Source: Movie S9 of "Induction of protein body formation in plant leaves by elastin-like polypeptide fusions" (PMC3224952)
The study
The authors express fluorescent proteins, with or without an elastin-like polypeptide (ELP) tag, in Nicotiana benthamiana leaves by Agrobacterium infiltration. They target them to different cell compartments and ask where they go and how much accumulates.

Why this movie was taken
It is a photobleaching (FRAP) test in leaf cells expressing pPGEK, a GFP-ELP fusion with a secretory signal peptide and a KDEL endoplasmic reticulum retention signal. Green is GFP fluorescence and reports the fusion protein; there is no second marker. The authors call the round green structures protein bodies. The white circle marks the small region, within a single body, chosen for bleaching. Single-panel confocal time-lapse, 86 frames over 3 min 3 s (about 2.1 s apart), no printed clock. Scale bar 5 µm. Not stated for this movie: the exact time of the bleach, the days after infiltration, and whether the silencing suppressor p19 was co-expressed.

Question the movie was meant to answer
What happens over time to the GFP signal in the targeted body, and in its surroundings, around a local bleach?

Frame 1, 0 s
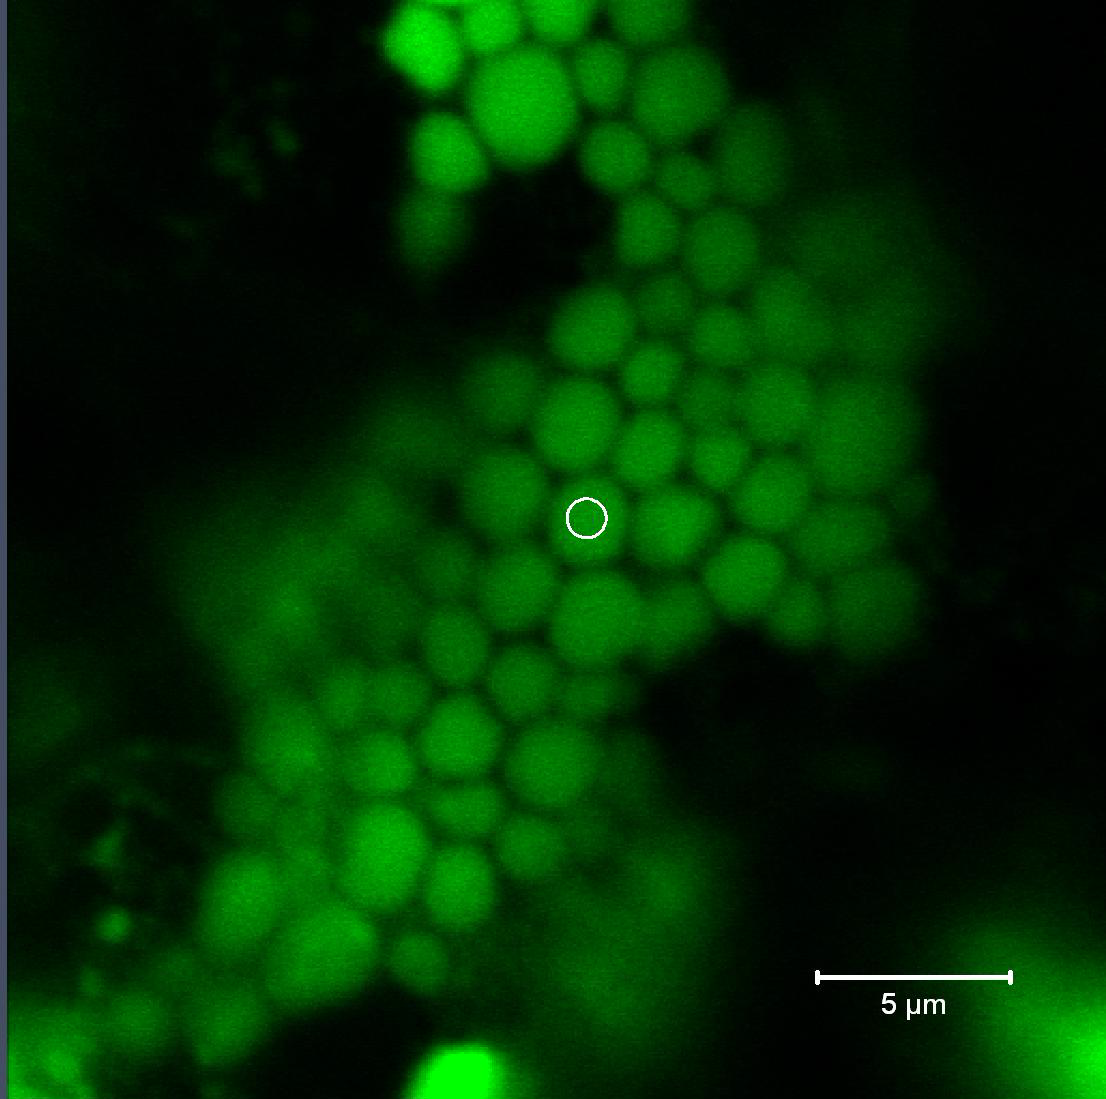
This leaf cell is making a secretory GFP-ELP fusion and storing it in protein bodies. The signal peptide sends the growing chain into the endoplasmic reticulum (ER), and KDEL returns escaped molecules from the Golgi. ELP chains are known to self-associate through hydrophobic contacts when concentrated, so the trapped fusion probably condenses into these bodies. In other work with the same kind of fusion, an ER membrane marker surrounds each body and appears to run on into the ER around the cluster (PMC4876836).

Dozens of bodies, mostly about 1 to 2.5 µm across, crowd together yet keep separate outlines. GFP fills each one fairly evenly rather than lining its rim, so the fusion occupies the whole interior. Faint, irregular signal beside the lower end of the pack may be ordinary ER, but there is no second marker to confirm it. The dark areas are places without fusion, perhaps vacuole or other organelles.

The bleach is aimed at a spot about 1 µm wide inside a body about 2 µm wide. If the fusion is mobile, bleached and intact molecules will mix and the whole body will dim; if it is solid, a dark hole will persist. Refilling from outside would require a connection to ER or to neighbouring bodies. For now the GFP inside the circle roughly matches the rest of its body, so no bleach is evident yet.

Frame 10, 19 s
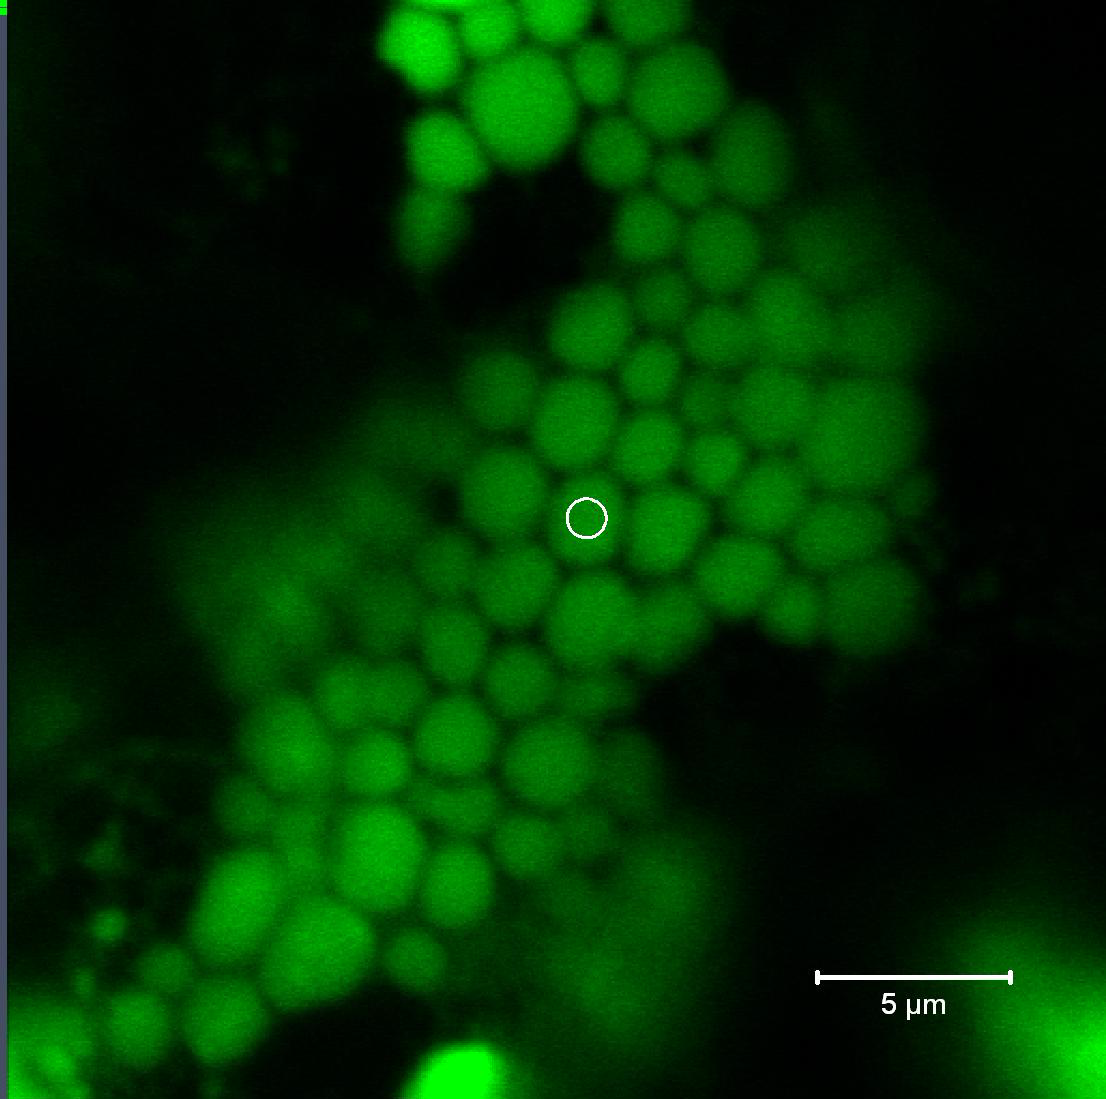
The protein bodies hold their fusion steadily over these 19 s. GFP inside the circle still resembles the rest of its body, with neither a dark hole nor a clear whole-body loss, so I see no bleach yet. Neighbouring bodies also keep roughly their brightness, which makes this a useful baseline: routine scanning is destroying little GFP, so a later abrupt loss confined to the target could be attributed to the bleach.

The bodies shift slightly but keep the same neighbours, and none visibly fuse or divide. Close packing and probably a bounding membrane keep them apart, although contact alone cannot tell us whether their interiors connect. Bodies at the lower-left edge gain sharper outlines, most likely by moving into the focal plane rather than by forming anew.

Beside them, faint GFP strands and patches change shape. That net-like, shifting pattern strengthens the case for ordinary ER, which is typically mobile in leaf cells, but does not show that it joins the bodies.

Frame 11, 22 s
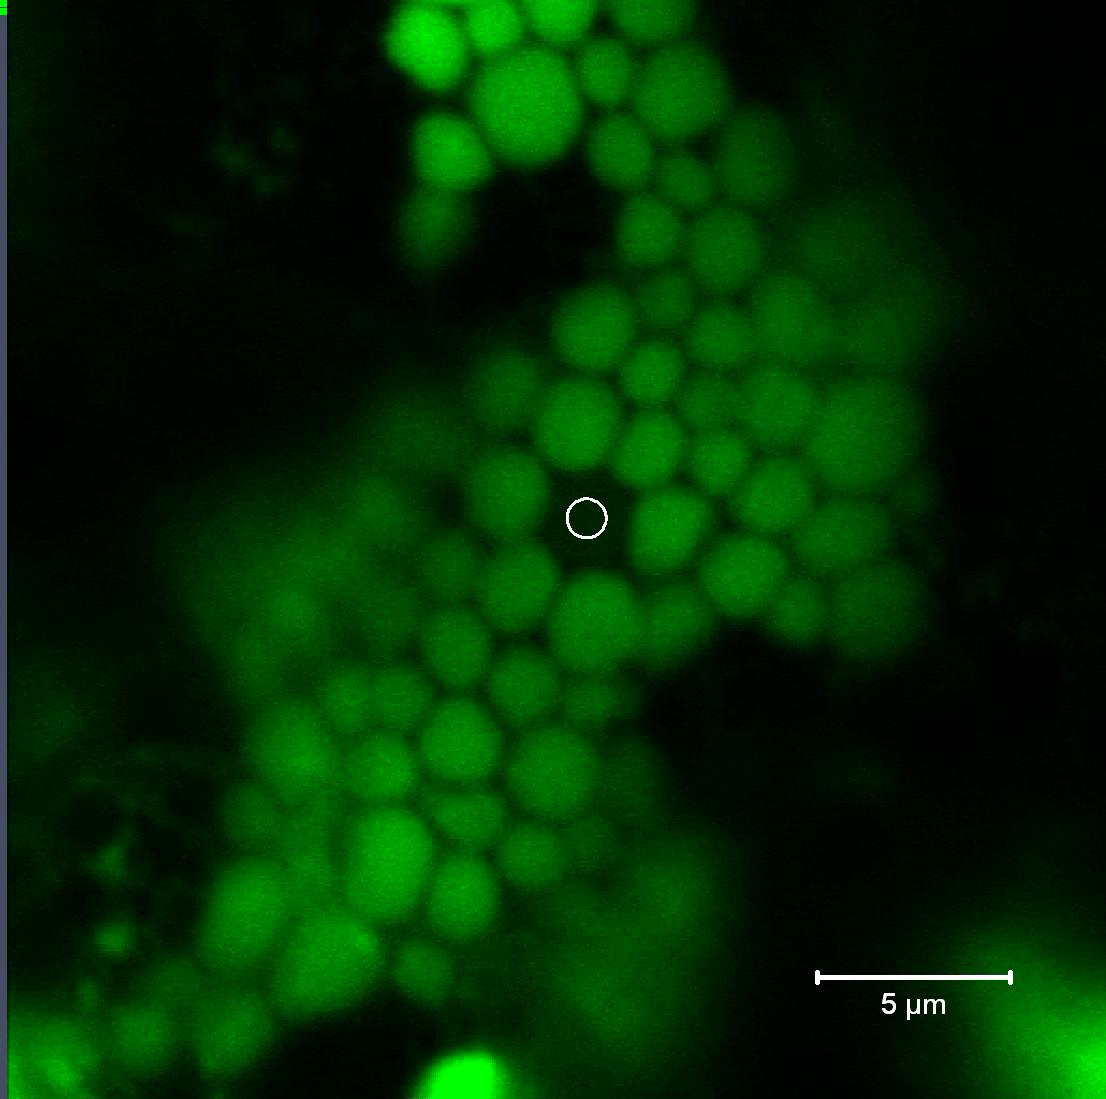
The targeted protein body has lost about three-quarters of its GFP fluorescence and is now as dark as the seams between bodies, so the bleach fell between these two frames. The loss is even across the whole body, about 2 µm wide, although the circle covers only its middle. Fusion molecules therefore probably move freely inside, passing through the laser spot and being bleached until few intact ones remain. A solid, immobile core would have left a bright rim. Some laser light must spread beyond the circle, but bodies almost touching the target lose only about 5%, no more than bodies across the field, so spread alone is unlikely to explain such a sharply bounded loss. In other leaves, light aimed at part of one GFP-ELP body also rapidly converts the whole body (PMC4876836), and in the authors' companion movie of a large body, repeated bleaching of a small spot dims the whole body almost evenly.

The intact neighbours suggest that they do not share fusion with the target within a couple of seconds: so fast a pool would have drained them too. The target's place in the pack stays open while its neighbours shift only slightly, so the body is probably still there, its GFP dark rather than its protein gone. Slower refilling from ER or neighbours remains possible.

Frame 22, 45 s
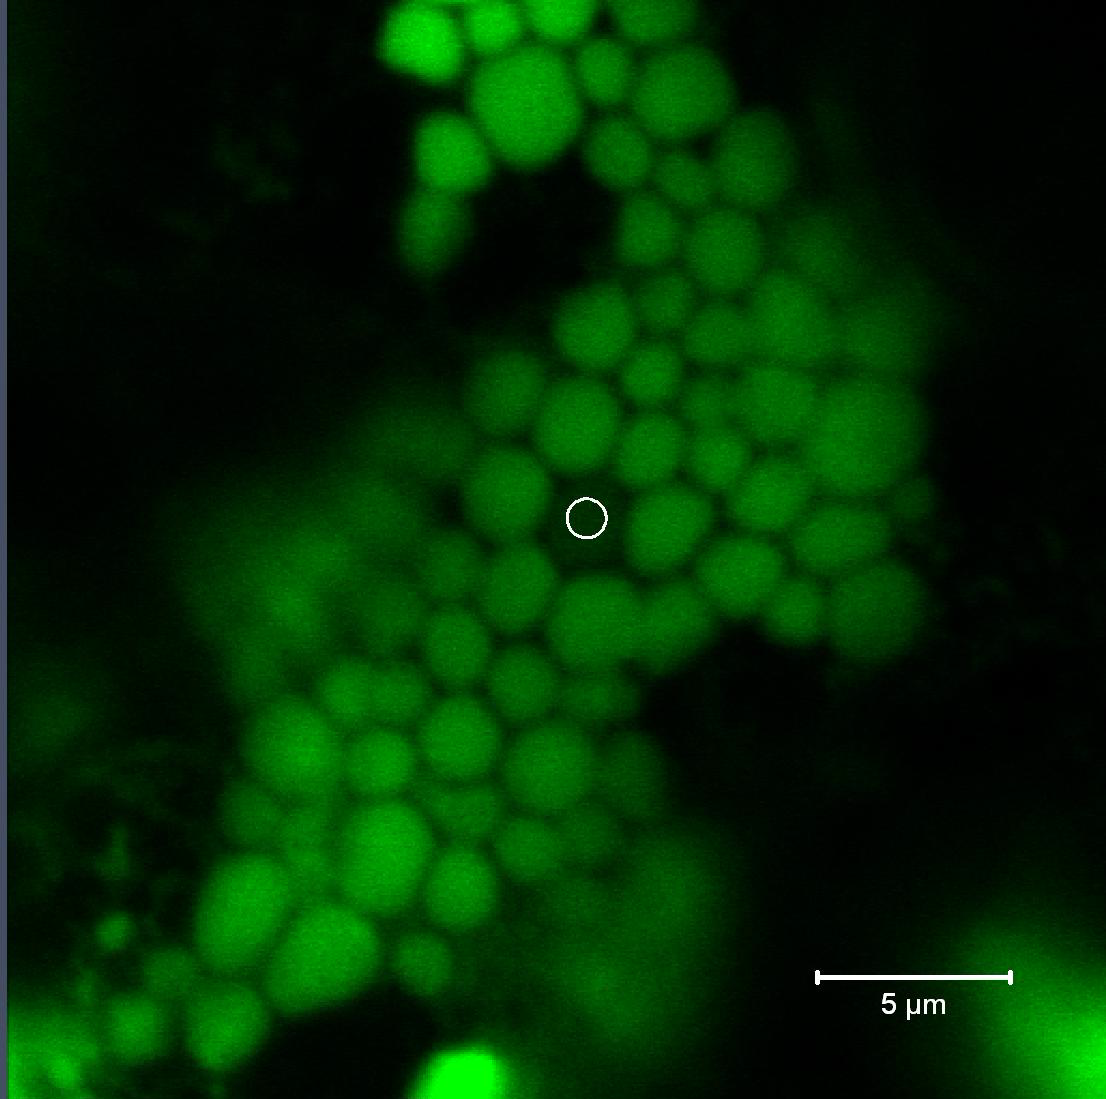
The bleached protein body has begun to take in intact fusion. Its GFP first fell a little further, to about a sixth of the starting level at 24 s, perhaps as the bleach finished, and has since climbed steadily to about a third by 45 s. Its neighbours meanwhile held or dimmed slightly, so the target has gone from about 20% to about 40% of their brightness in roughly 20 s. The seams around it did not brighten overall, which argues against a focal shift or stray light and for GFP returning to the body itself.

The gain is even across the body, with no bright edge growing inward from any side. Molecules that enter therefore probably spread through it faster than new ones arrive, so entry is the slow step. GFP in ordinary ER lumen of this species recovers with half-times of about 0.5 to 5 s (PMC5853952). This body refills more slowly, as expected if supply passes through narrow connections or if little fusion leaves the condensed stores at any moment. A return of GFP from a reversible dark state could add to the early rise.

The bordering bodies keep their places and have not closed into the target's, which supports a bleached body still sitting there. I see no clear fusion or division.

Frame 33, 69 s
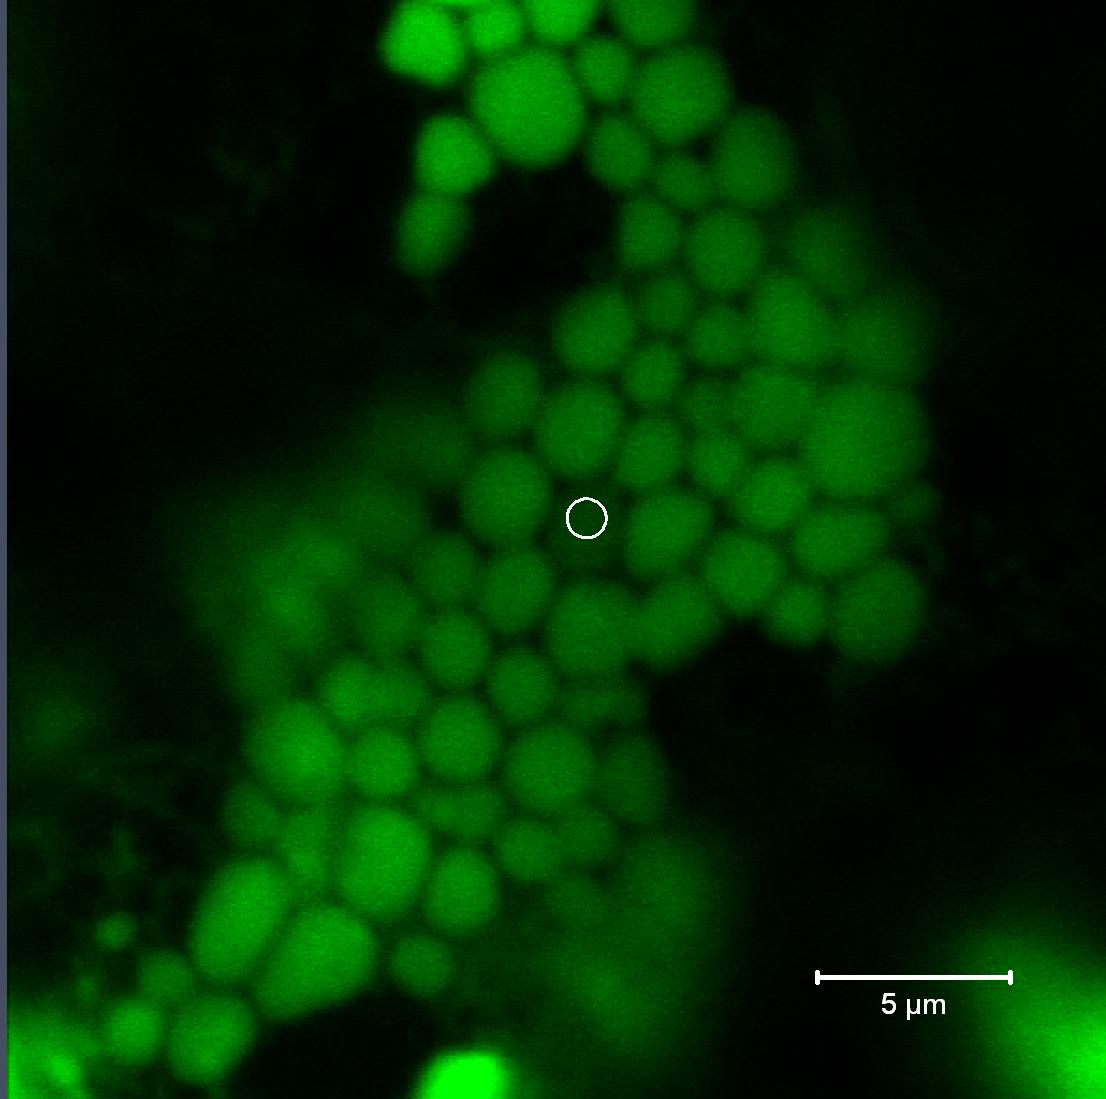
The bleached protein body keeps refilling. By 69 s, about 47 s after the bleach, its GFP has reached about 43% of its starting level, up from a third at 45 s, and about 57% of the brightness of its dimming neighbours. A separate round disc now shows against darker seams, so the body never left: it kept its place while its GFP was dark and is becoming fluorescent again.

The fusion probably mixes within a body in about two seconds, yet takes tens of seconds to enter one. That contrast fits a fluid store linked to the rest of the ER system through a bottleneck. In other leaves, photoconverted GFP-ELP spreads from one body to its neighbours while the irradiated body regains GFP in about 2 min, probably through the ER (PMC4876836). GFP leaving a reversible dark state is a weaker explanation, since such switching usually takes seconds (PMC4169462). New synthesis should brighten the unbleached bodies as well, and they dim instead.

The bordering bodies nudge slightly without fusing or filling the gap. At the pack's lower end the faint, probable ER strands rearrange, but the frames do not show whether they are the route of supply.

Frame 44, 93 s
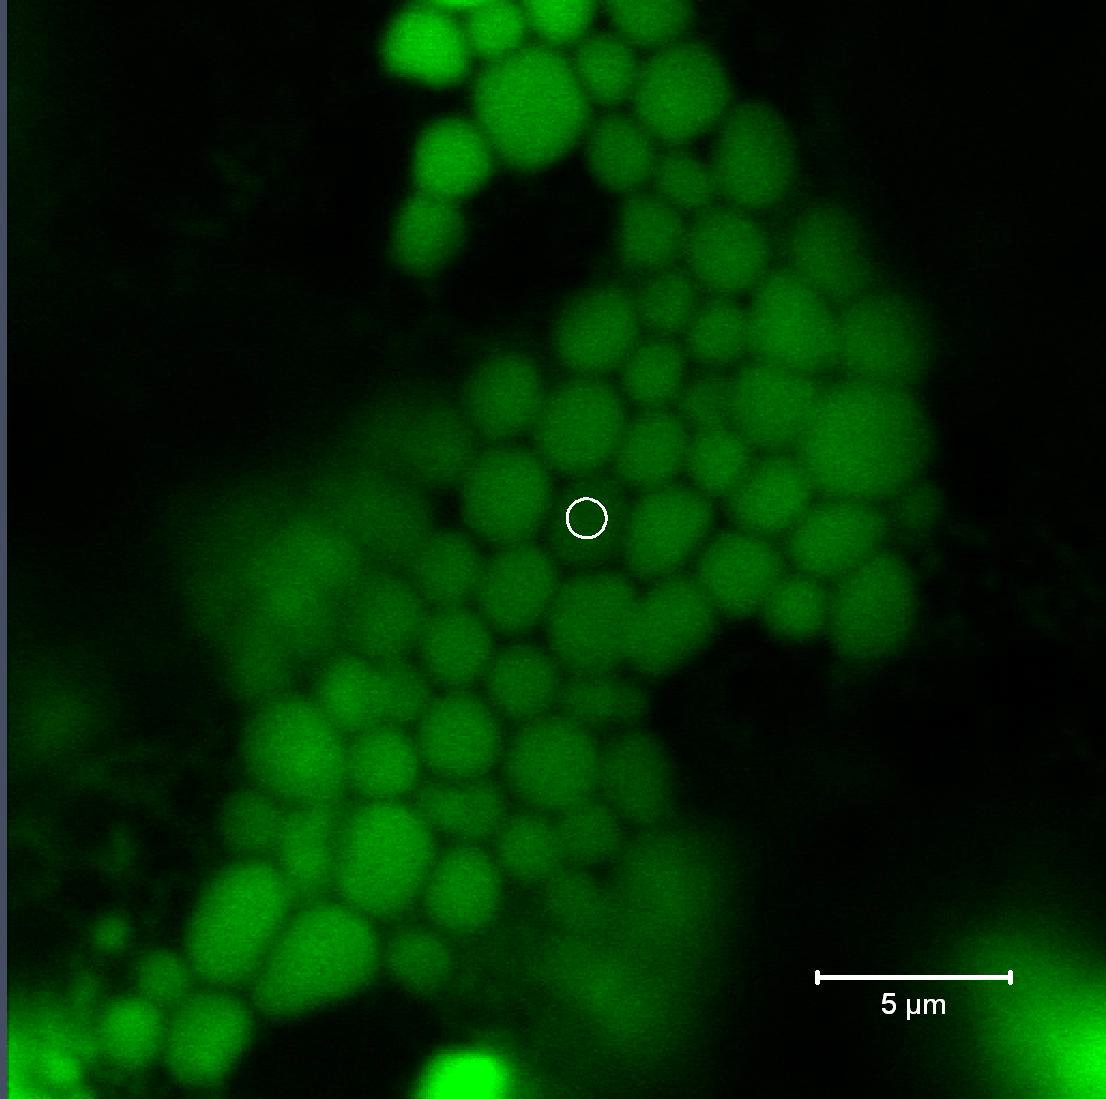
The bleached protein body goes on gaining fusion, now more slowly. At 93 s, about 71 s after the bleach, its GFP is near 47% of its starting level and about 70% of its neighbours' brightness. The slowing is expected as the difference in intact fusion between body and surroundings shrinks. The gain is still even across the body, with no bright patch or inward gradient, so mixing inside remains faster than entry.

The surrounding bodies are dimming, and the nearest ones most: bodies bordering the target have lost about a quarter of their GFP signal since before the bleach, in-focus bodies beyond 5 µm roughly a tenth. That is what drainage of intact fusion toward the target, and entry of bleached fusion in return, would produce. Scanning bleach and uneven focus also contribute, so the bias is suggestive rather than proof.

The touching pair beside the target keeps its combined outline, so I see no new fusion there. Bodies along the right flank look sharper, probably through small focal shifts. The refilling therefore takes place without bodies visibly merging.

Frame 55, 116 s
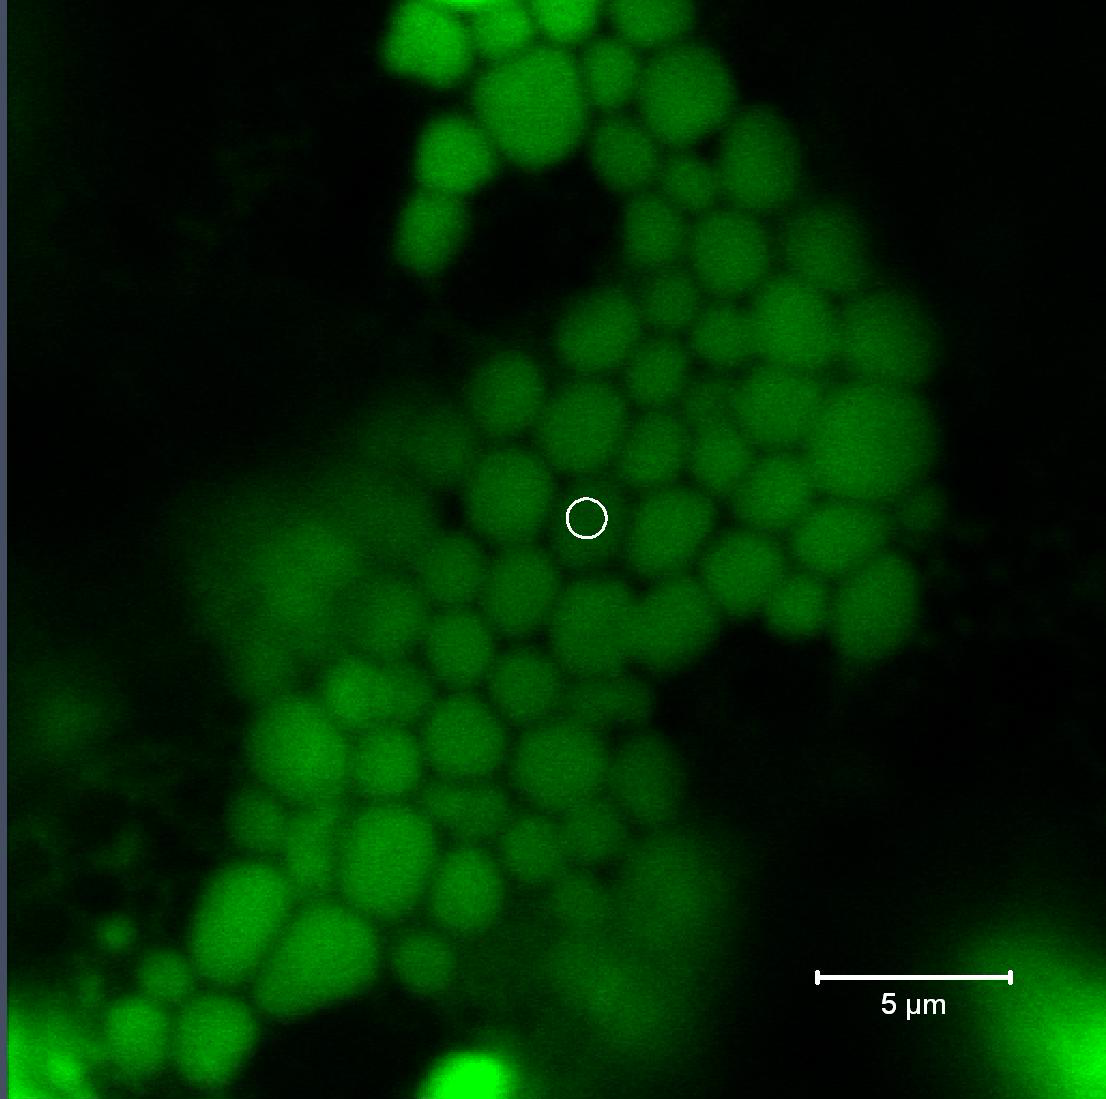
The bleached protein body now holds about half of its original fluorescence, and its absolute gain has nearly levelled off. At 116 s, about 94 s after the bleach, it stands at roughly three-quarters of its neighbours' brightness, up from about 70% at 93 s. Much of that closing now comes from the neighbours, which keep dimming. Supply into the body is thus becoming balanced by loss from scanning, and by a shared pool that itself holds less intact GFP.

The glow in the target is a filled disc with darker seams round it, and those seams have not brightened since the bleach. It is therefore mostly GFP in the body rather than out-of-focus light from above or below. Bodies nearest the target are still the most dimmed, which remains consistent with their giving up intact fusion to it.

The pack shifts by less than 0.1 µm while neighbours stay in place, perhaps gentle cytoplasmic movement or drift of the leaf. The target moves with the pack, as expected of an intact body. Some borders on the right flank blur, but I see no clear fusion.

